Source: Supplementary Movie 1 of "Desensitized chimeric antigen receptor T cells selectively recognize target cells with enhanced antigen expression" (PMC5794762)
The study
The authors make human T cells carrying a chimeric antigen receptor (CAR) called MVR, which recognises HLA-DR, and ask how binding strength and antigen amount affect their action on target cells. Targets are Epstein-Barr virus-transformed human B cell lines (EBV LCLs) from donors whose HLA-DR binds MVR weakly (DRweak) or strongly (DRstr). The MVR CAR T cells come from DRweak donors; CD19 CAR T and non-transduced T cells are comparisons.

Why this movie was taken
To follow target-cell apoptosis live after mixing T cells and EBV LCLs 1:1. EBV LCLs carry CellTrace violet (blue); T cells lack this label. A caspase-3/7 reagent reports apoptosis (red); an apoptotic EBV LCL appears magenta. Six panels, two rows of three. Upper left is DRweak EBV LCLs, apparently with non-transduced T cells (the available description is cut off); probably DRweak targets above, DRstr below, and non-transduced, CD19 CAR and MVR CAR T cells left to right, but this is unconfirmed. Nineteen images, 5 min apart, 0 to 90 min. No scale bar is visible.

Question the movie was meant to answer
Does the apoptotic signal in EBV LCLs change over time, and does it differ between panels?

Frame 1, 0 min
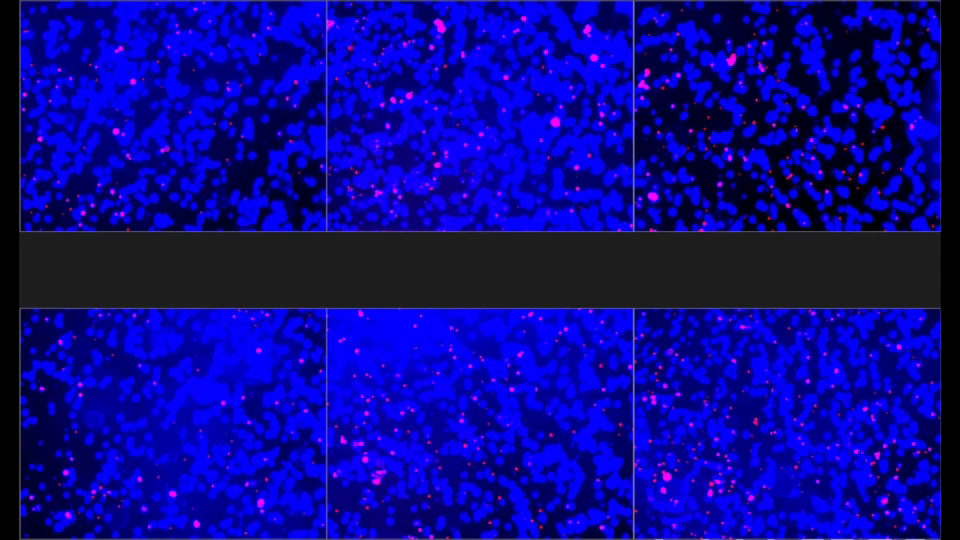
The system is a killing assay in which CAR T cells meet transformed B cells. EBV LCLs carry abundant HLA-DR and CD19 and normally grow in clumps, and here nearly all the visible cells are CellTrace-labelled LCLs, lying singly or in crowded aggregates; the T cells are unlabelled and unseen. When a CAR binds its antigen, it signals through its intracellular domains, and the T cell forms a synapse and releases perforin and granzymes. In other work, granzyme B activates caspase-3 directly and through mitochondria within minutes to hours. The experiment asks whether MVR's affinity for HLA-DR changes that outcome, with CD19 CAR T cells as a strong comparison and non-transduced cells showing background death.

At the start, most LCLs lack caspase-3/7 activity, but every panel already has scattered positive cells. Those in the probable non-transduced panels suggest baseline death from culture and handling. The CAR panels seem to hold somewhat more, which could be early killing before imaging or just uneven seeding. Small caspase-positive spots without clear CellTrace are probably dying T cells or apoptotic fragments. LCLs are sparser in the probable DRweak–MVR panel, so later comparisons should consider the fraction of targets dying and its change from this baseline.

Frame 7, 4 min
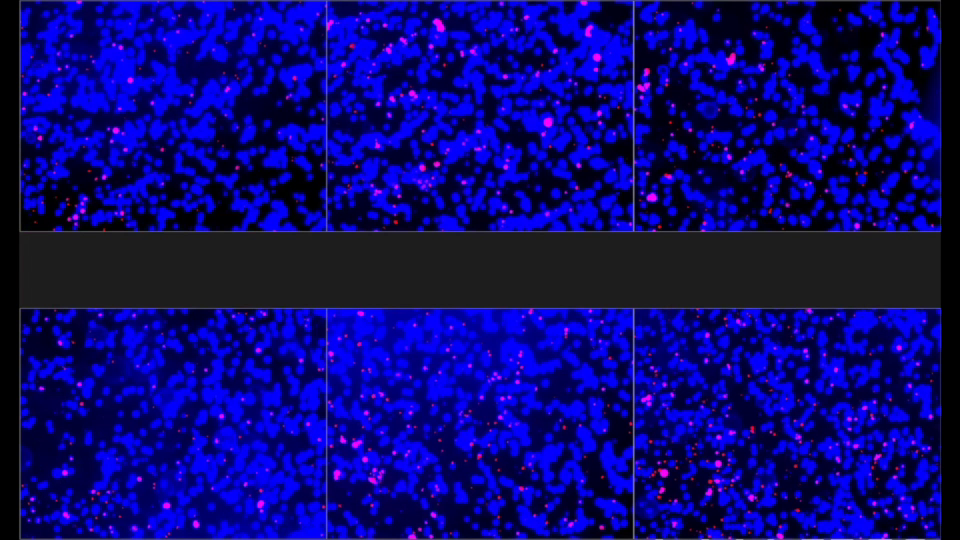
The LCLs are still settling and rearranging, which should bring more of them into contact with the unseen T cells. Within one imaging step the diffuse CellTrace haze thins in the crowded panels and individual cells become distinct, probably because LCLs that were above the focal plane have sunk onto the layer. Loss of dye by dying cells is less likely, since the haze also clears in the probable non-transduced panels.

Caspase-3/7-positive cells are slightly more numerous in both probable CD19 panels and the probable DRstr–MVR panel, by similar small amounts, with little change in the DRweak–MVR and non-transduced panels. Some granzyme-driven killing could have begun, but cells already dying may simply have settled into focus. Many of the largest positive cells persist from the start, so they were committed to death before imaging.

The haze also weakens my earlier reading of colour: some apparent CellTrace overlap may have been out-of-focus light, so small caspase-positive spots cannot be confidently assigned to LCLs.

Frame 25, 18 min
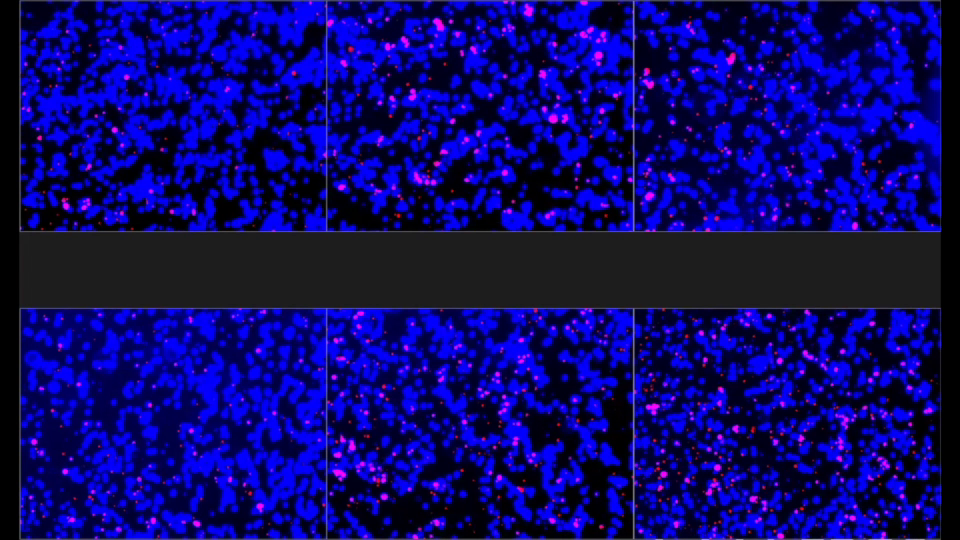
Caspase-3/7 activation is now spreading unevenly between the wells, as expected if CAR recognition is starting to kill targets. Positive cells increase most in the probable DRstr–MVR panel, where they are scattered through the whole layer, and also in both probable CD19 panels, partly as small neighbouring groups. The probable non-transduced panels stay near baseline even where the haze clears, so settling into focus alone is a poor explanation for the rise. This timing fits perforin and granzyme delivery, probably followed by direct caspase-3 cleavage, although synapses and granules are not visible here.

The probable DRweak–MVR panel gains LCLs and haze but few additional caspase-positive cells. Weak HLA-DR binding may be slowing or limiting killing, or newly arrived targets may simply not have been engaged yet. Because haze appears here while clearing elsewhere, LCLs are probably drifting as well as sinking, so the sparse field I noted at the start was partly temporary.

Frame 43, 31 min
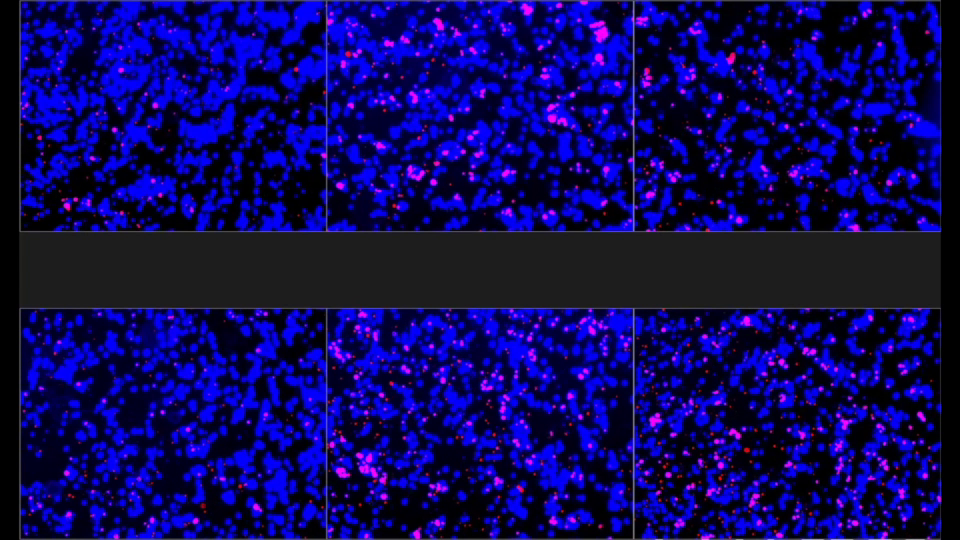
CAR-dependent killing is now clear in both probable CD19 panels and the probable DRstr–MVR panel, where roughly a quarter or more of the visible CellTrace-labelled LCLs carry caspase-3/7 signal, against under a tenth in the non-transduced panels. In the CD19 panels, new positive cells often appear beside earlier ones, enlarging the existing groups. A few T cells may be killing neighbours in the same LCL aggregate in turn, or several T cells may have gathered there, but dying cells drifting together could also contribute. DRstr–MVR deaths remain more scattered, suggesting that many separate contacts are productive.

The probable DRweak–MVR panel now begins to respond, gaining small groups of positive LCLs, though fewer than the other CAR panels. Weak HLA-DR binding therefore seems to delay or reduce killing rather than prevent it. Haze also clears here, but it clears in the probable DRstr non-transduced panel without a comparable rise, so clearer focus alone is unlikely to explain this. The number of separate CellTrace-labelled bodies hardly changes where coverage thins, so the thinning reflects settling and probably some fading of the dye, not lysis.

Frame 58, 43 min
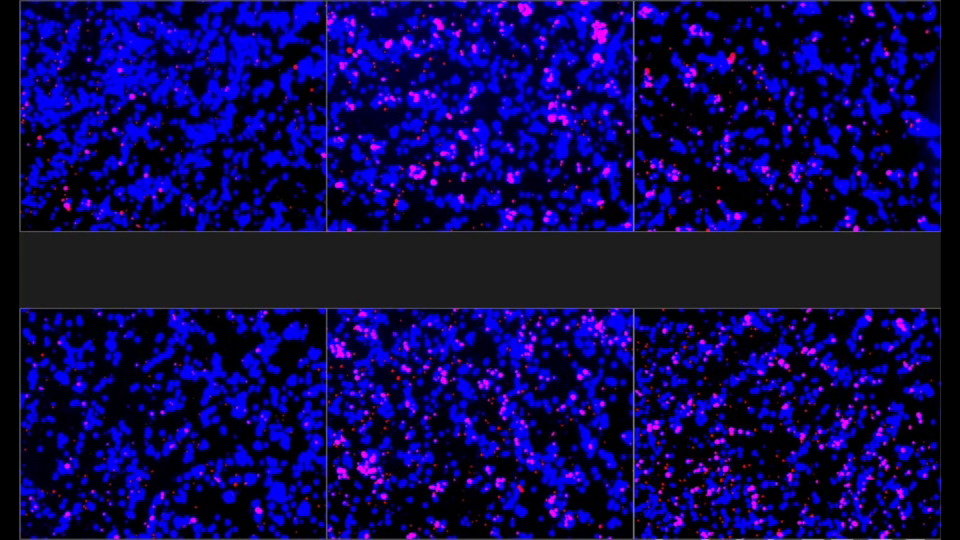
CAR-driven apoptosis keeps accumulating at similar rates in both probable CD19 panels and the probable DRstr–MVR panel. In the DRweak–CD19 panel the caspase-3/7-positive groups grow, while DRstr–MVR deaths stay dispersed through the layer. Most cells already positive stay so. Persistence fits the biology, because cleaved executioner caspases usually commit a cell to death and the reporter signal remains after activation.

The probable DRweak–MVR panel gains only a few positive cells, mostly in or near existing groups, so its response remains limited. Weak binding may let fewer contacts reach the signalling threshold for granule release, though fewer T-cell encounters could look the same.

The probable DRstr non-transduced LCLs show wider dark gaps, yet their apoptosis stays near baseline. Their number is nearly unchanged and they are no more aggregated than before, so the gaps probably come from CellTrace fading, which makes each saturated cell look smaller. The same dimming occurs in all panels, so lost CellTrace coverage cannot be read as killing or as clumping.

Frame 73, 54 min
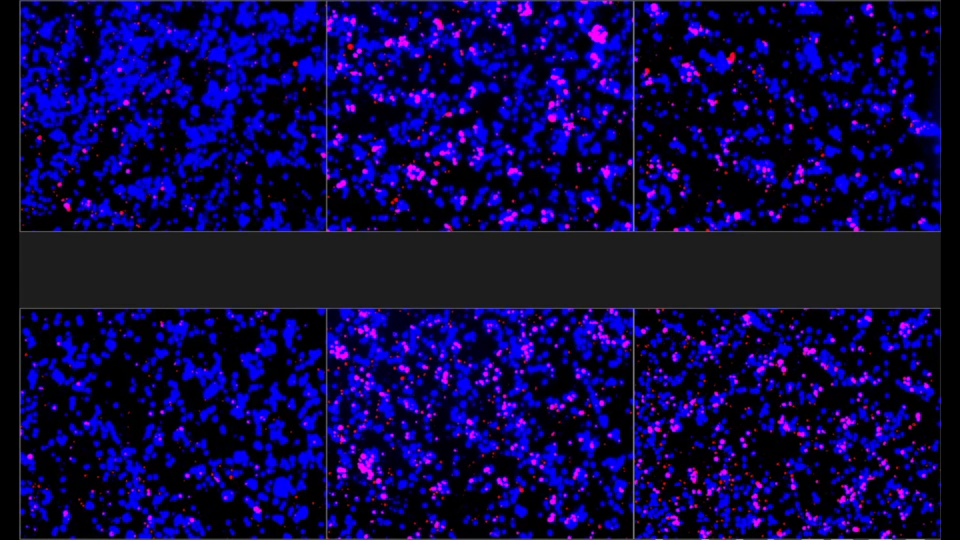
Killing continues in both probable CD19 panels and the probable DRstr–MVR panel, where about a third of visible LCLs are now caspase-3/7-positive. The deaths are spread evenly among DRstr LCLs facing MVR CAR T cells, but neighbours die together more often than chance in the DRstr–CD19 panel, and less strongly in DRweak–CD19. The DRweak–MVR response barely grows, so weak binding seems to limit how many targets die as well as delay them, unless T-cell encounters are fewer there. Both non-transduced panels remain near baseline, so the deaths still track CAR recognition.

Groups of dying LCLs also change shape. In the DRweak–CD19 panel, a large group opens into a ring around a caspase-negative centre, then fills in by the end of the interval. A smaller DRweak–MVR group gathers around a caspase-negative, labelled centre and then loosens. The centre of the large ring is as bright in CellTrace as its rim, so it is probably an LCL not yet in apoptosis, or overlapping light from its neighbours. Nothing shows an unlabelled T cell there. Such shape changes are not evidence of new deaths.

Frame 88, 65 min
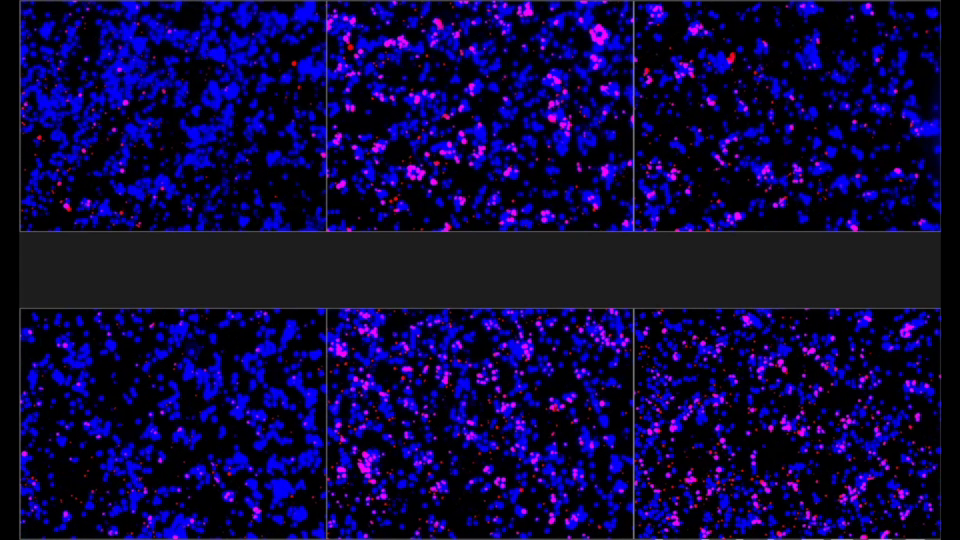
CAR-driven apoptosis has nearly reached a plateau. Most caspase-3/7-positive LCLs were already positive at 54 min, and the positive area changes little in the CD19 and MVR panels. Small additions among DRstr LCLs facing CD19 or MVR CAR T cells are partly confounded in the CD19 panel, where haze clears at the same time. The slowing could mean that the easily reached targets have been hit and T cells must detach and find new ones, but nothing here shows that directly.

The compact group of dying LCLs in the DRweak–CD19 panel reopens into a ring around a caspase-negative centre that still carries CellTrace. The closure was reversible, so apoptotic shrinkage alone cannot explain it. Passive shifting or tilting of the clump would fit, as would an unseen motile T cell pushing among loosely bound targets.

DRweak–MVR killing shows no further gain. The DRweak non-transduced panel stays flat, but the DRstr non-transduced panel edges up, mostly with small or dim spots. It remains far below the DRstr CAR panels, so the ranking holds, though background death in DRstr LCLs is not perfectly constant.

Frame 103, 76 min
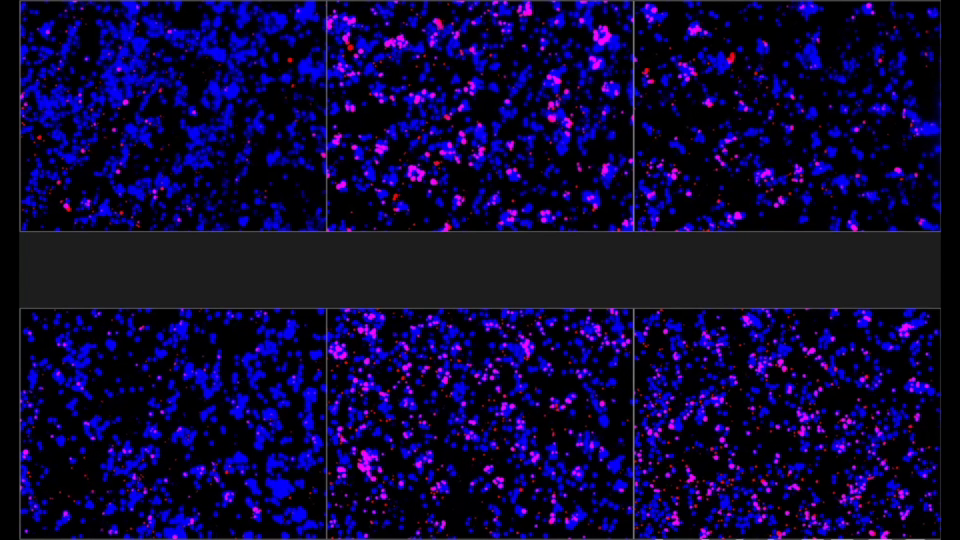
The CAR response stays near its plateau. Most caspase-3/7-positive LCLs are the same cells as at 65 min, with at most a small gain in the probable DRstr–MVR panel. Some CellTrace-labelled cells there carry only weak caspase signal. They may be recently hit targets whose caspases are still cleaving the reporter, though cells slightly out of focus would look similar. The DRweak–MVR panel shows no gain and the DRweak non-transduced panel stays at baseline, while the DRstr non-transduced panel holds its slightly raised level.

Many positive LCLs keep visible CellTrace and remain as discrete bodies. Because CellTrace binds proteins covalently, this suggests that they are in apoptosis but have not yet broken up; the gradual dimming is shared with the non-transduced wells and so is probably bleaching. Even in the strongest panels, more than half of the visible LCLs remain caspase-negative. At 1:1, some have probably not met a productive T cell, while others may be engaged but still below the caspase threshold.

In the DRweak–CD19 panel, the ring of dying LCLs becomes more irregular but stays open, which fits a loosely held, shifting group.

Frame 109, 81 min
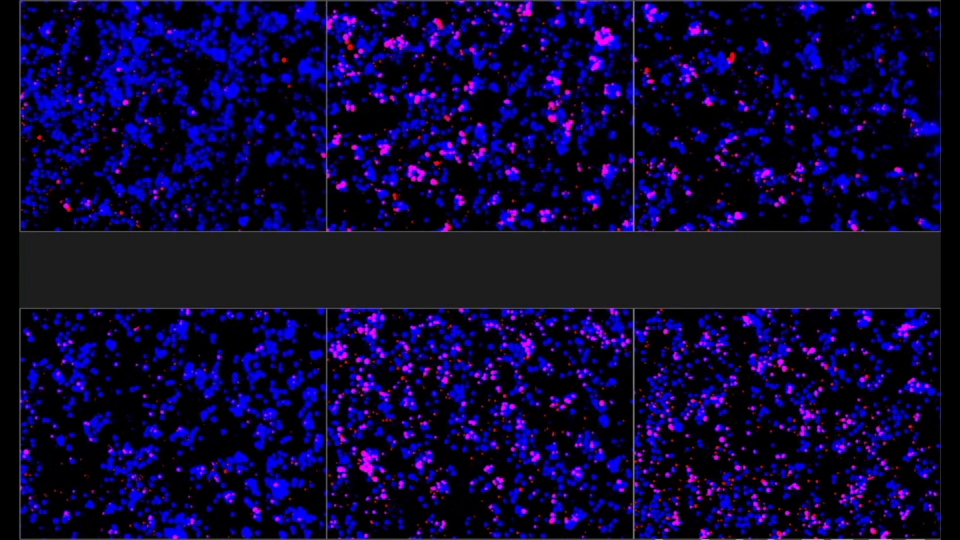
CAR-driven killing has levelled off. In the CD19 and MVR panels almost all caspase-3/7-positive LCLs are ones already positive at 76 min, and no CAR panel shows a clear jump. More than half of the LCLs remain caspase-negative even in the DRstr–MVR panel, so the slowing cannot simply mean that targets have run out. T cells may be held on dying targets, need time to rearm, or have few unhit LCLs within reach.

The largest change is in the probable DRstr non-transduced panel, where LCLs shift within and between clumps and caspase-positive spots become more numerous than at any earlier time. The added signals are mostly small or dim, including one within a large clump that looked negative before. With no CAR present, they are probably spontaneous deaths or dying cells moving into focus. Killing through ordinary T-cell receptors is also possible if these T cells are HLA-mismatched or EBV-specific; virus-specific T cells can cross-react with mismatched LCLs in other work (PMC8039299). This background is rising in DRstr LCLs but not in DRweak LCLs, and should be discounted from the CAR panels.

In the DRweak–CD19 panel, clusters of dying LCLs still change shape without clear recruitment, and DRweak–MVR killing stays limited.

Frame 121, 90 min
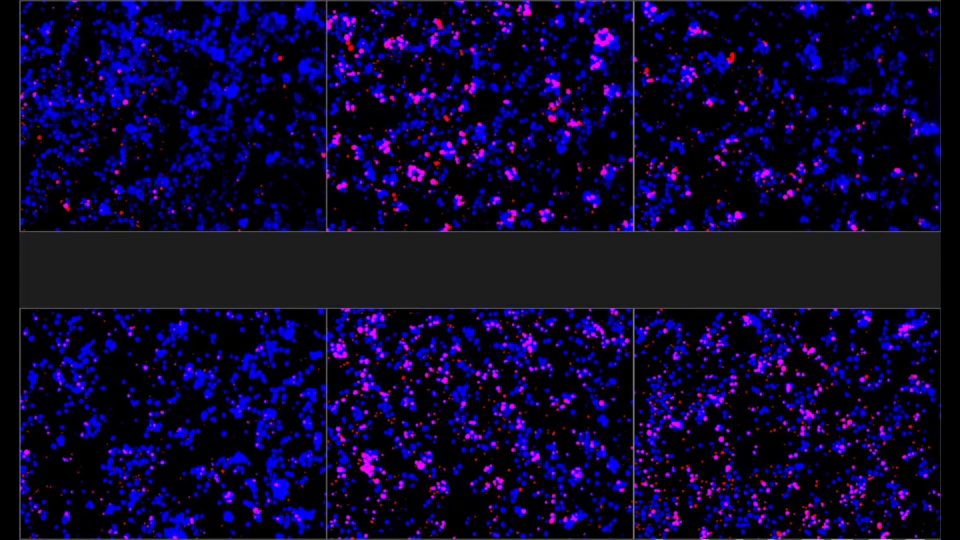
CAR-driven apoptosis is at a plateau at the end of the movie. Nearly all caspase-3/7-positive LCLs in the CAR panels were already positive at 81 min. The DRweak non-transduced panel remains at its starting level, while the DRstr non-transduced panel ends somewhat higher, with about one in six visible LCLs positive against about two in five in the DRstr CAR panels. In the probable DRweak–CD19 panel, a string of dying LCLs bends, spreads and then parts into two pieces without clear new deaths, as weakly bound cells moved by neighbours or unseen T cells might.

If the panel assignments are right, the comparison is informative. DRweak LCLs die readily with CD19 CAR T cells, so they are not simply resistant to apoptosis. MVR CAR T cells kill DRstr LCLs well, so they are competent killers. Limited DRweak–MVR killing therefore points to weak CAR–HLA-DR engagement, although HLA-DR amount and T-cell encounter rates are not measured here.

More than half of the LCLs remain caspase-negative, so 90 min captures an early wave of killing. Whether DRweak–MVR would catch up is not shown; in a 4 h assay MVR CAR killing rose with affinity, yet one LCL with no significant MVR scFv binding was still killed effectively (PMC7191539).

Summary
T cells bearing a CAR can recognise HLA-DR or CD19 on LCLs and trigger caspase-3/7, probably by delivering perforin and granzymes. T cells and synapses are unseen, and panel identities are inferred. At 0 min every panel holds scattered caspase-positive cells, about a tenth of visible LCLs, probably mostly baseline death. LCLs then settle, the early CellTrace haze clears, and apoptosis diverges. By about 15 min positive LCLs have increased in both probable CD19 panels and the probable DRstr–MVR panel. DRweak–MVR lags, gaining small groups by about 30 min. Most of the rise is over by 55–65 min, and a plateau follows with more than half of LCLs still caspase-negative. Dying LCLs tend to neighbour one another in the CD19 panels but are scattered in DRstr–MVR. CellTrace dims in every panel while the number of LCL bodies barely changes, so shrinking CellTrace coverage is probably dye fading, not lysis or clumping. The DRweak non-transduced panel stays flat; the DRstr one rises modestly after about 60 min. The deaths' timing and distribution fit CAR recognition, with weak HLA-DR binding apparently delaying and limiting killing.

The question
Yes: the apoptotic signal in LCLs rises over time and differs between panels. The 0, 18 and 54 min frames show the rise and divergence; 76 and 90 min show the plateau with the differences maintained. Roughly, positive LCLs go from 11–13% to about 42% in the DRstr CD19 and MVR panels, from 11% to 30% in DRweak–CD19, and from 10% to 20% in DRweak–MVR. They stay near 6% in the DRweak non-transduced panel and drift from about 10% to 15% in the DRstr one. The movie answers clearly that the panels differ, but only partly why. Panel labels are unconfirmed, there is one field per condition, and overlap of the two signals is approximate, especially under the early haze and as CellTrace fades. HLA-DR amount and T-cell contacts are not shown, so binding strength is a supported inference, not a demonstrated cause. It agrees with a 4 h assay in which MVR CAR killing rose with affinity and then saturated (PMC7191539). That paper also reports that weak-affinity MVR CAR T cells are desensitised by HLA-DR on T cells, which could contribute here.

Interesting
First, DRweak–CD19 deaths cluster, sometimes as rings around caspase-negative centres. One ring opens at 45–50 min, fills by 55–60, reopens by 65 and stays open. Its centre is almost as bright in CellTrace as its rim, so it is more likely a surviving LCL or light from neighbours than an unlabelled T cell. T cells could be killing neighbours in turn, or dying LCLs could simply adhere. Labelling T cells and imaging in three dimensions would test it.

Second, many small caspase-positive bodies lack clear CellTrace, about equally in both DRstr CAR panels (54–90 min). They could be apoptotic fragments, LCLs with faded dye or dying T cells. In 6 h co-cultures, apoptosis of MVR CAR T cells rose with affinity from about 19% to 52%, against about 20% for CD19 CAR T cells (PMC7191539), so T-cell death is plausible, but the similar numbers with CD19 do not single out MVR. A T-cell dye and MVR T cells cultured alone would help.

Third, apoptosis levels off while many LCLs remain negative, yet small, dim positive spots increase late in the DRstr non-transduced panel. In the CAR panels T cells may be held on dying targets or rearming, or the remaining LCLs may be unreached or resistant. The late background could be spontaneous death, focus change or T-cell-receptor killing of mismatched or EBV-positive cells. The plateau is fairly certain; the causes are unknown. Longer tracking, LCLs cultured without T cells, granule-release reporters and added fresh T cells or targets could separate these.

